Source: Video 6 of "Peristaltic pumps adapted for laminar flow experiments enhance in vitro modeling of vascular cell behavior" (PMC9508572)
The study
The authors fit home-made pulse dampeners to a commercial peristaltic pump, intended to turn its pulsing output into steady laminar flow, and test how endothelial cells behave under pulsatile or laminar flow.

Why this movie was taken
It is the laminar condition (dampeners at the pump head's inlet and outlet, constant pump speed); a companion movie shows the pump without dampeners. Human umbilical vein endothelial cells (HUVECs) were grown to confluence on a gelatin-coated channel slide and kept in a stage-top incubator. Target shear stress was 12 to 15 dyn/cm2, with flow raised stepwise at the start. Single-panel bright field, 10x objective, no fluorescent marker. One image every 20 min for 24 h; the printed label counts timepoints 1 to 73. Scale bar 275 µm. Flow is left to right in the paper's other flow images; the direction is not stated for this movie.

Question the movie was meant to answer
Do the shape, orientation and movement of the cells change during 24 h under this flow, and if so, how and when?

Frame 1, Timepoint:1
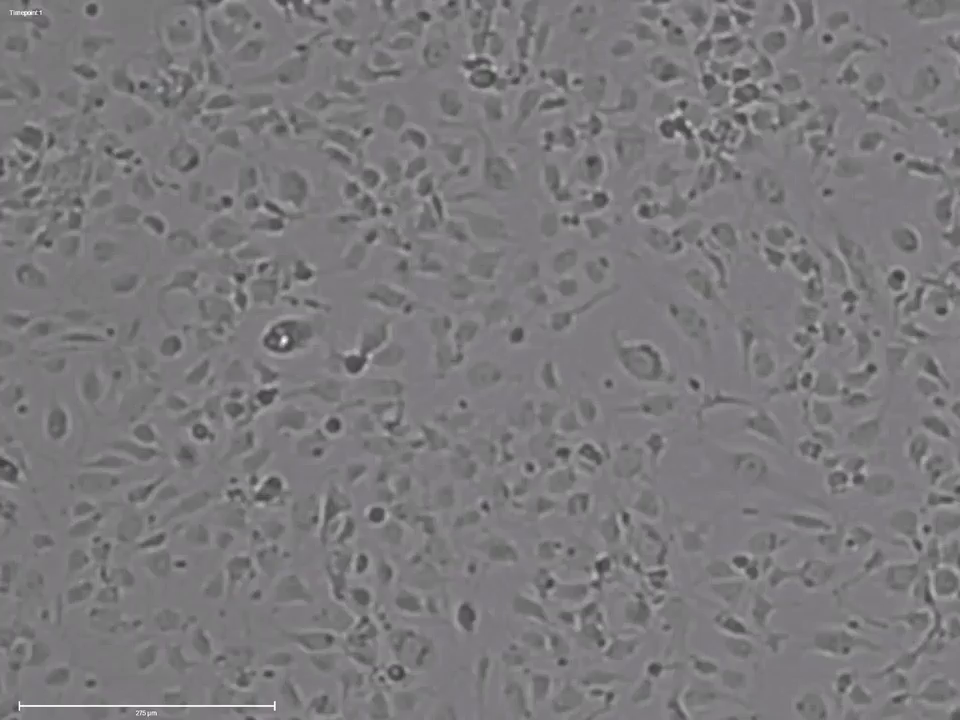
These HUVECs are endothelial cells, which in life line the umbilical vein as a single layer joined by VE-cadherin junctions and anchored to matrix through integrins. In other work, flow drag is sensed at junctions (PECAM-1, VE-cadherin, VEGF receptors), the apical surface and adhesions; over hours, Rho-family GTPases then reorganise actin, and many endothelial cells elongate and align with sustained laminar shear. The experiment asks whether dampened flow at 12 to 15 dyn/cm2 does this here, and whether the cells also change how they move.

At timepoint 1 the population has no shared axis. Most cells are compact, polygonal or irregular, and the scattered spindle-shaped ones point in different directions, as expected of cells not yet organised by flow. Density is uneven: crowded clusters lie beside smooth areas holding a few large, well-spread cells. Although the culture was described as confluent, those areas could be either very thin lamellae or bare gelatin, since unlabelled contrast shows mainly the thicker cell bodies. Small, dark, rounded cells, some with bright halos, sit among the flat ones; they are probably loosely attached, dying or dividing. One large cell contains bright, refractile inclusions, perhaps vacuoles. A single frame cannot show movement, or whether the stepwise rise in flow has begun.

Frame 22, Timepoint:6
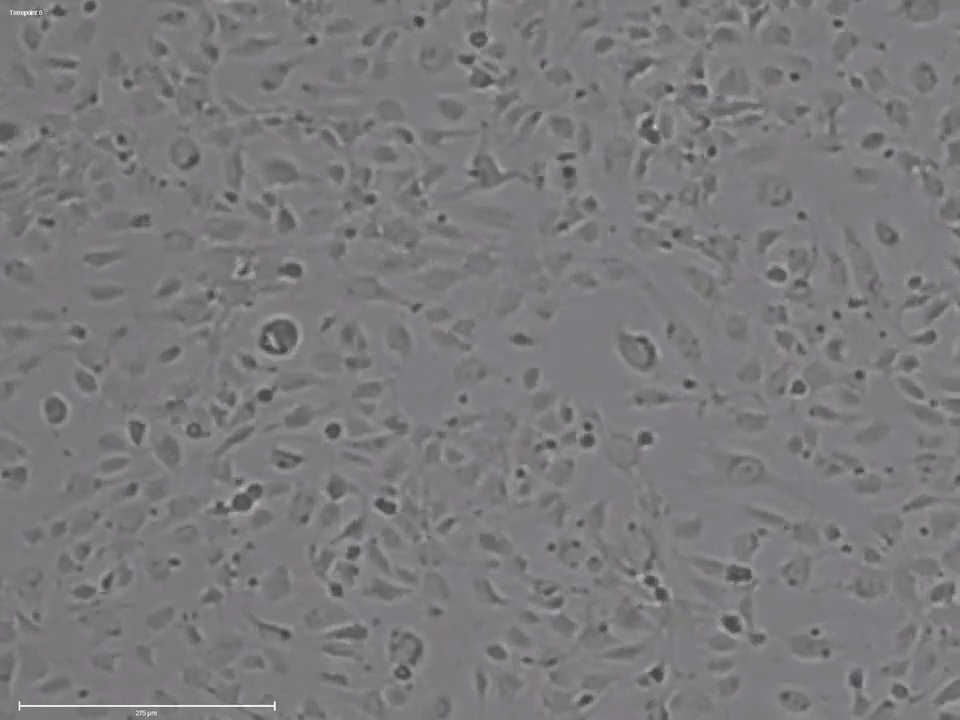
Over these 100 minutes the HUVECs rearrange locally, and after the first half hour or so a weak leftward bias enters their crawling. Many small cells shift or change shape while several large, spread neighbours barely move, so this is individual crawling and remodelling, not a sheet carried by flow. The typical net shift is only about 6 µm per hour, but far more of the layer moves left than right, while many spots stay still, which argues against stage drift. A front and rear are probably being set already.

The cells lean only slightly toward the presumed flow axis: some on the left are spindle-shaped along it, but polygonal and oblique cells remain everywhere. That fits other work in which alignment takes many hours, because stress fibres and adhesions must be rebuilt.

Contacts are also giving way. A smooth, sharp-edged gap opens near the centre as a neighbouring cell's long process shortens, probably through actomyosin contraction and loss of adhesion under the new load. Bare gelatin there is likely but unproven. The large cell with inclusions rounds up yet stays in place, probably partly detaching under stress; division is less likely. The refractile clump at upper right thins, its cells having spread, dispersed or washed away.

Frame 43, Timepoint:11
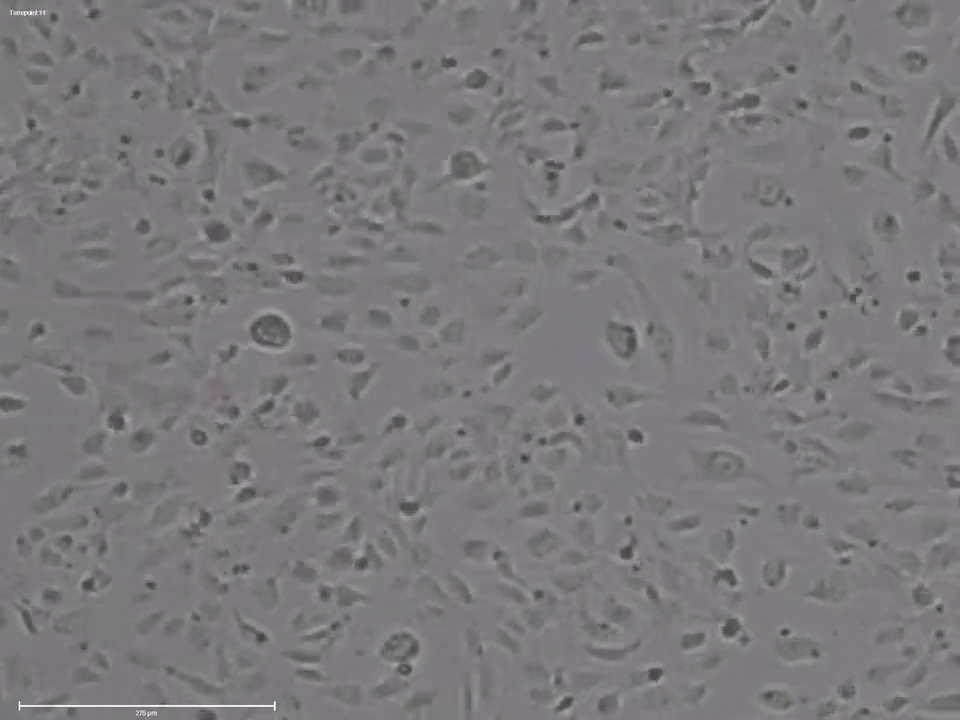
The HUVECs are still remodelling one by one, and the leftward component of their crawling strengthens. Several cells shift left by roughly 15 to 25 µm, while the large cell at lower centre barely moves. A rounded cell near the left edge goes about 50 µm, step by step. Such uneven shifts argue against stage drift alone. If flow runs left to right, this is upstream travel; in other work confluent HUVECs at 7 dyn/cm2 or more set their front-rear polarity against the flow (PMC3798183). Active crawling is likely, since drag would push them downstream.

Elongation lags behind: more cells at left and upper centre-left lie along the presumed flow axis, but most remain as compact as before and polygonal or oblique cells persist elsewhere, so front-rear polarity may be set before stress fibres align.

The cell with long processes above the centre retracts them and rounds up, probably through contraction and adhesion loss. The bright inclusions of the large round cell fade but faint ones remain; as the cell thickens they may simply lie out of focus. It has not divided or washed away, so it remains anchored. The central gap persists, though cells have encroached on its left and lower margins.

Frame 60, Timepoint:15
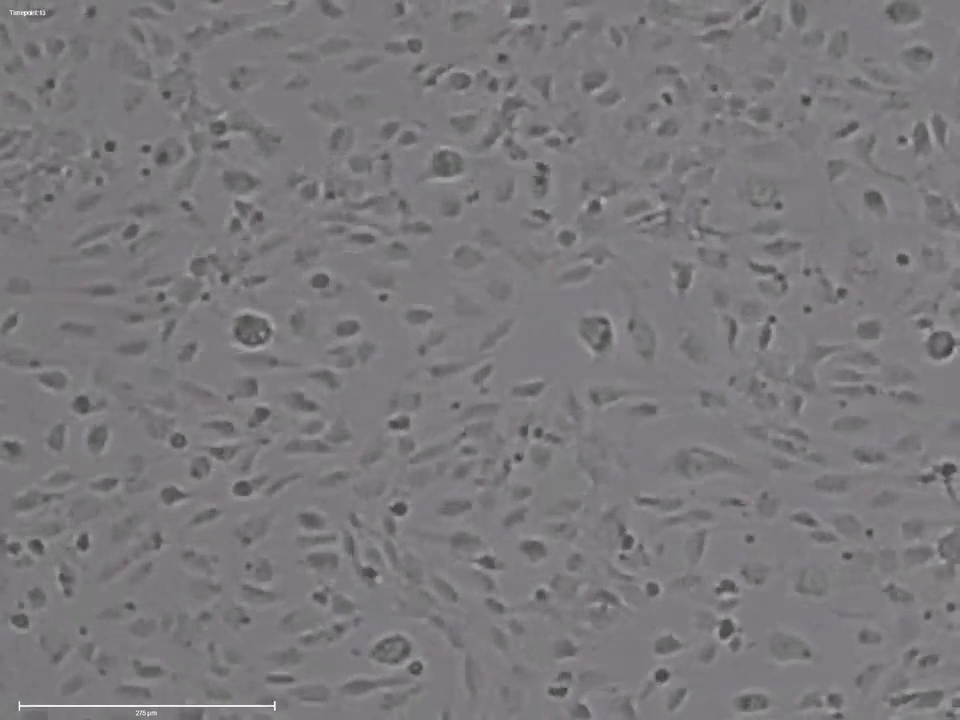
The HUVECs now share a clearer direction of crawling, and some are taking on shapes that match it. Over 80 minutes many cells travel left, in small steps and by unequal amounts: about 20 to 28 µm for several near the middle, but only 5 to 10 µm for spread cells at upper right and lower centre, so stage drift cannot explain it all. The large cell right of the lower middle draws out a tapered right end while its body advances left, suggesting a trailing rear; Rac-driven protrusion in front with RhoA-driven rear contraction is the probable machinery. Whether this is upstream still depends on the presumed flow direction.

More cells in the middle and right are stretched along that axis, but oblique streams remain at lower left and lower centre, so alignment is partial.

The central gap persists but shifts left as cells on both sides move; its right-hand neighbour rounds up while travelling. The large round cell also moves about 20 µm, still rounded and with small bright inclusions, so rounding does not stop it crawling.

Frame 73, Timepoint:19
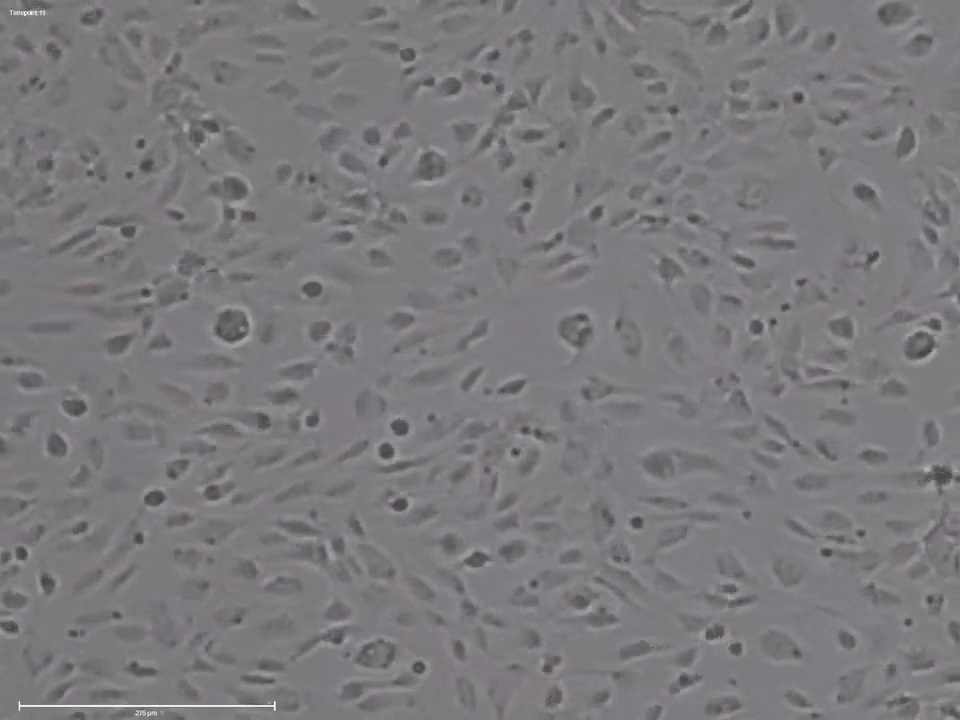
The HUVECs keep crawling left while alignment lags, so directed migration is persistent rather than a brief reaction to flow onset. Over this hour several large cells, including the inclusion-bearing round cell and the one right of the gap, move about 20 to 23 µm, while spread cells at upper right move far less. A small, dark, rounded cell beside the large bottom cell hardly moves as its neighbour slides left, further evidence against simple stage drift.

The tapered cell right of lower middle supports the trailing-rear reading: its left front advances farther than its tail, so it lengthens as protrusion outpaces rear retraction.

Left of centre, two dark round bodies come to lie near each other, but they do not arise by division: one was a dark cell from the start, and the other is a pale, flat neighbour that darkens and rounds up within about 40 minutes. Above the inclusion-bearing cell, another flat cell darkens and rounds. Contraction with loosened adhesion is the probable cause in each case.

The gap travels left without closing, as cells on both sides move the same way. Oblique streams persist at lower left and lower centre.

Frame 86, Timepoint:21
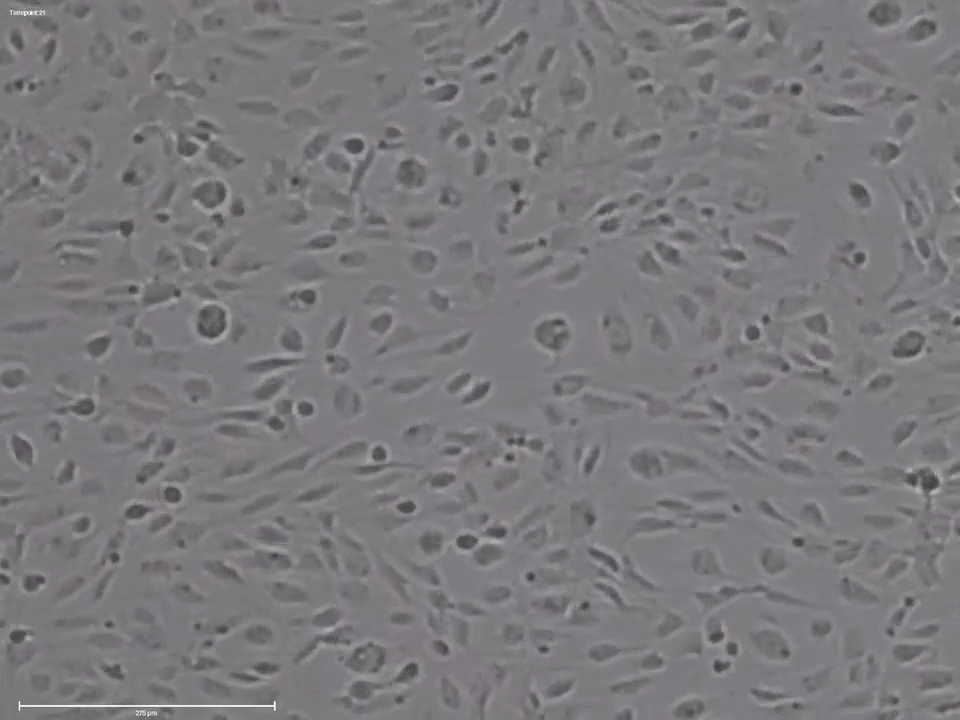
The HUVECs keep crawling left at a steady pace, while a few also stretch along the direction of travel. Over this hour the inclusion-bearing round cell, the cell right of the gap and two large cells above centre-left each advance about 22 to 27 µm, much as in the hour before, so the layer's leftward migration seems to have levelled off at a typical 16 µm per hour. The tapered cell and those at upper right cover only about 8 to 14 µm, a pale upper-right cell barely moves, and one small dark cell below centre even shifts slightly right, so speed varies from cell to cell. Differences in polarity, adhesion or contact with neighbours could explain this; the frames cannot separate them.

Left of the gap, one cell narrows from about 40 to 60 µm long along the presumed flow axis, probably as actin bundles extend along it, yet a neighbour becomes an oblique, almost upright spindle. Alignment thus remains local.

Of the two rounded neighbours left of centre, one stays round; the other gives way to a paler, flatter patch at the same place, probably by respreading. The small round cell beside the large bottom cell lengthens, also showing that rounding can be reversible.

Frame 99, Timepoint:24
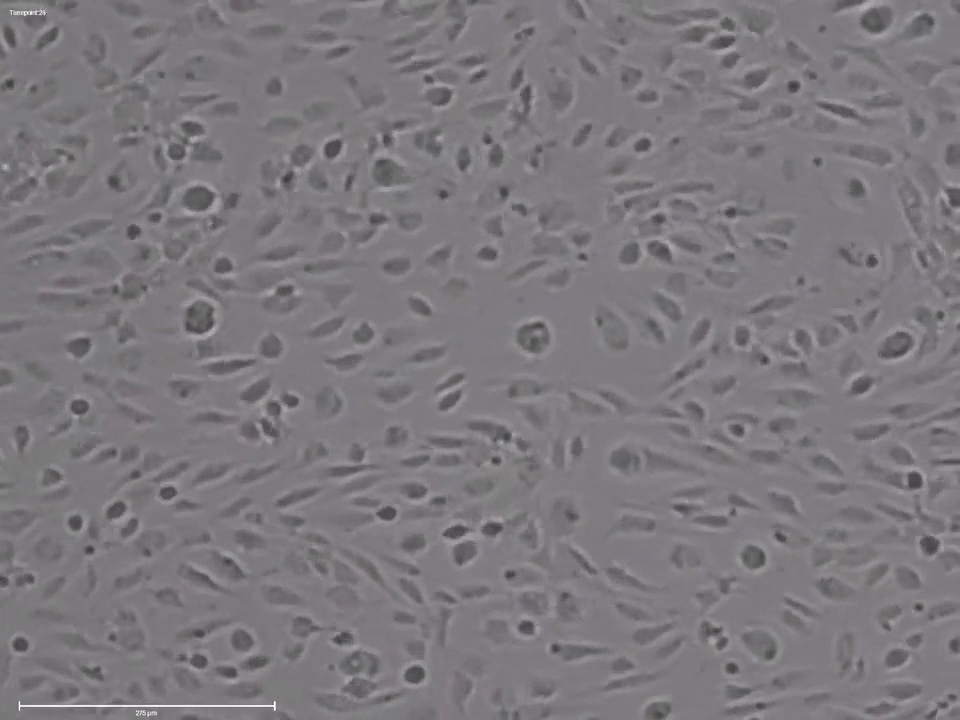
The HUVECs go on crawling left, and some now bring their long axis into line with that travel, so shape is beginning to catch up with polarity. Left of the gap, the almost upright spindle swings stepwise to a shallow angle, nearby flat or rounded cells draw out lengthwise, and a dark round cell in the stream below flattens again. Reorganised actin and adhesions probably drive these turns. A close oblique pair keeps its slant, so alignment is still partial.

Speeds still differ: in 60 minutes the inclusion-bearing cell moves about 13 µm, the cell right of the gap about 20 µm, and the cell under that one roughly 45 µm while lengthening. Each cell also varies over time, as the inclusion-bearing cell slows while the tapered cell speeds up to about 23 µm, yet the layer as a whole keeps its pace.

At lower right a spread cell becomes dark and round, through either mitotic rounding or weakened adhesion. The gap stays open because its left-hand cells also advance.

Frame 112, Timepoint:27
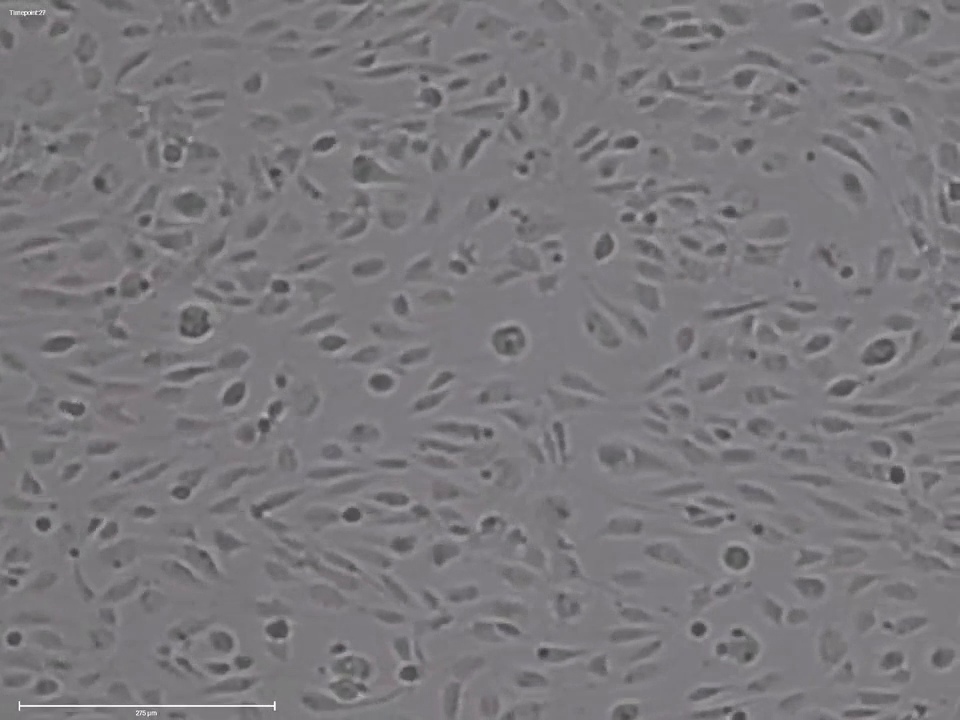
The HUVECs keep crawling left, and several reshape to match, but a shared axis is still incomplete. In this hour the round cell right of the gap advances about 27 µm, the tapered cell about 17 µm and the large round cell left of the gap only about 6 to 8 µm. Two compact cells left of the gap travel roughly 30 to 40 µm and lengthen along their path. Above them, a large cell draws out a tail on its right as its body moves left, a second case of front-rear polarity, probably with rear adhesions releasing late.

Alignment is not one-way: a cell at the gap's left edge turns from oblique to nearly upright as it travels, and the oblique pair keeps its slant. Rounding and spreading also run both ways. A flat cell below the gap becomes dark and round, perhaps entering mitosis or loosening its adhesions, while a large round cell at upper left flattens late in the interval. The rounded lower-right cell has not visibly divided.

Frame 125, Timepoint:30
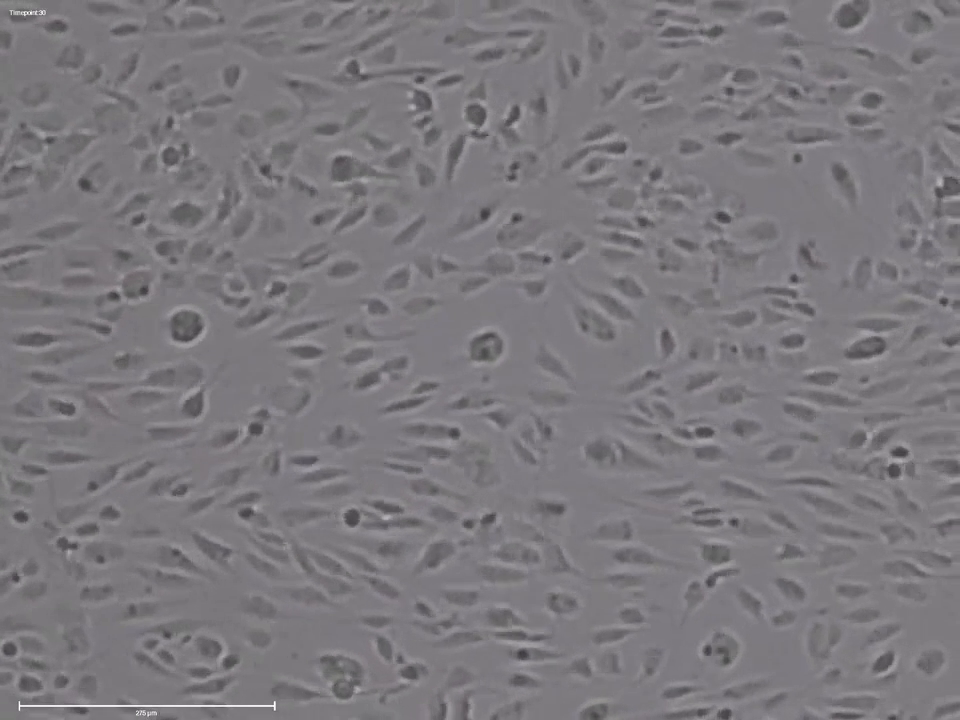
The HUVECs keep crawling left, and more of them now pull their shape into line with that travel, so alignment is spreading cell by cell. In this hour the round cell right of the gap advances about 25 µm, the tapered cell about 14 µm and the large round cell left of the gap about 10 µm. Below the latter, a compact cell covers about 44 µm in even steps and ends with a pointed right rear, while the tail above the gap thins behind its advancing body. Rear contraction with slow adhesion release is probable.

Two cells left of the gap lengthen along their path. At upper right, an oblique spindle apparently swings to near-horizontal while its neighbour stays steep and nearly still.

The rounded cells below the gap and at lower right both flatten without visible division, favouring reversible adhesion loss over mitosis. Meanwhile, an upper-centre spindle rounds up within the last 20 minutes, cause unclear.

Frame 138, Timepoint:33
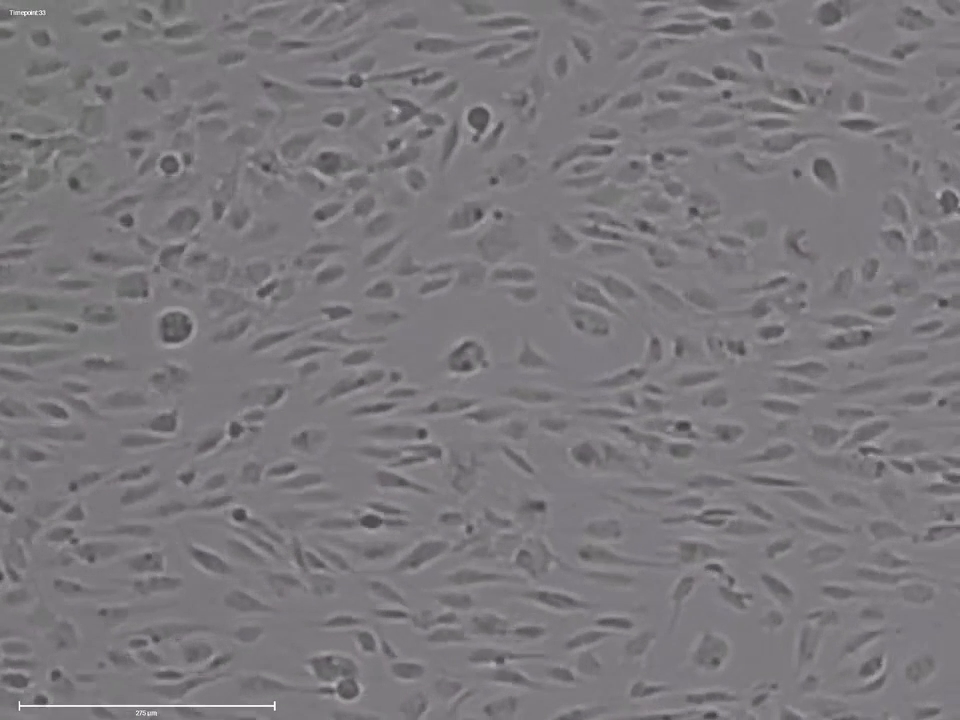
The HUVECs keep crawling left, and several show the other half of the crawling cycle: the rear letting go. The compact cell that had grown a pointed right end covers about 28 µm this hour and pulls that point in, becoming blocky. Above the gap, the long tail shortens until it can no longer be told from neighbouring cells. RhoA-driven contraction and adhesion turnover probably do this, so some of the lengthening is a passing phase of migration rather than fixed alignment. Below the tapered cell, another still trails a long thin rear.

The large round cell left of the gap advances about 13 µm, the one on its right about 20 µm and the tapered cell about 18 µm; the gap stays open.

Left of the gap, two small cells become a drawn-out, shallow-angled pair, yet the lower-left stream remains oblique. In the open area at upper right, a steep spindle shortens as it moves. The rounded upper-centre cell stays round and nearly still, without dividing.

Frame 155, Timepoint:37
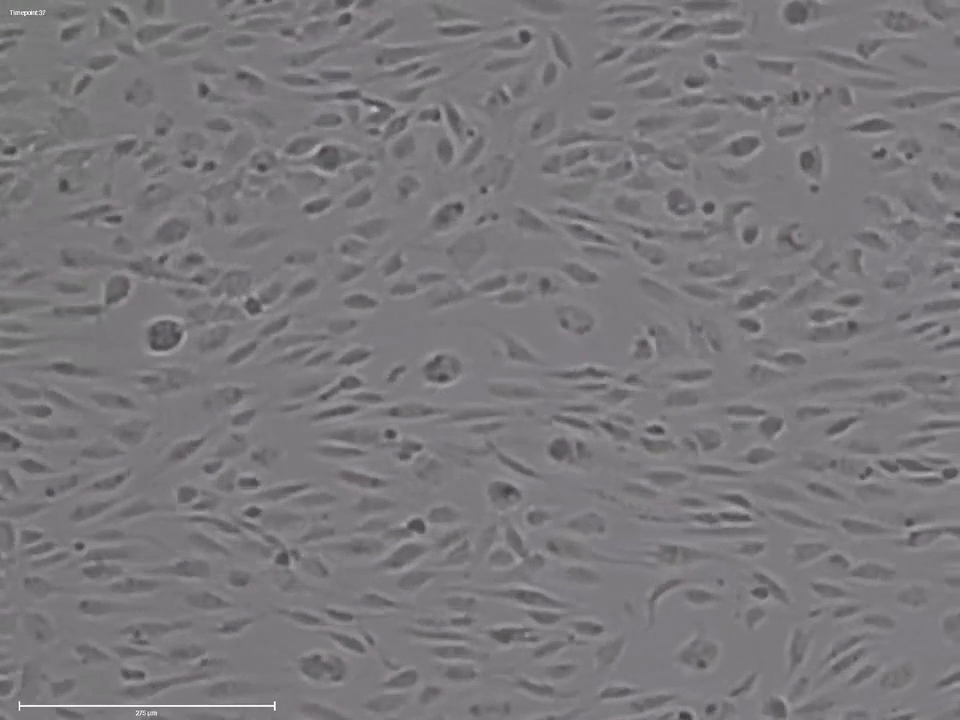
The HUVECs keep crawling left at much the same pace, so directed migration is sustained while alignment fills in unevenly: most elongated cells now lie within 30° of the shared axis. Over 80 minutes the large round cell left of the gap advances about 14 µm, the one on its right about 30 µm and the tapered cell about 25 µm. A tiny dark cell between the first two stays put while its neighbours pass, again arguing against drift.

Polarity still shapes cells: the triangular cell behind the round one on the gap's right draws out a slanting rear, probably through slow adhesion release. The lower-left oblique pair becomes longer and thinner but keeps a slant, while an upright spindle beside it rounds up.

In the stream below the left-hand round cell, an oval cell crawls up beside a small dark one, so that two parallel bodies lie together and then part; this is one cell passing another, not a division. Within the first 20 minutes, the rounded upper-centre cell gives way to a slender spindle at the same spot, probably by respreading, whereas the round cell beside the large bottom cell vanishes with its thin process and leaves a smooth space, so it probably detached and washed away. The gap stays open.

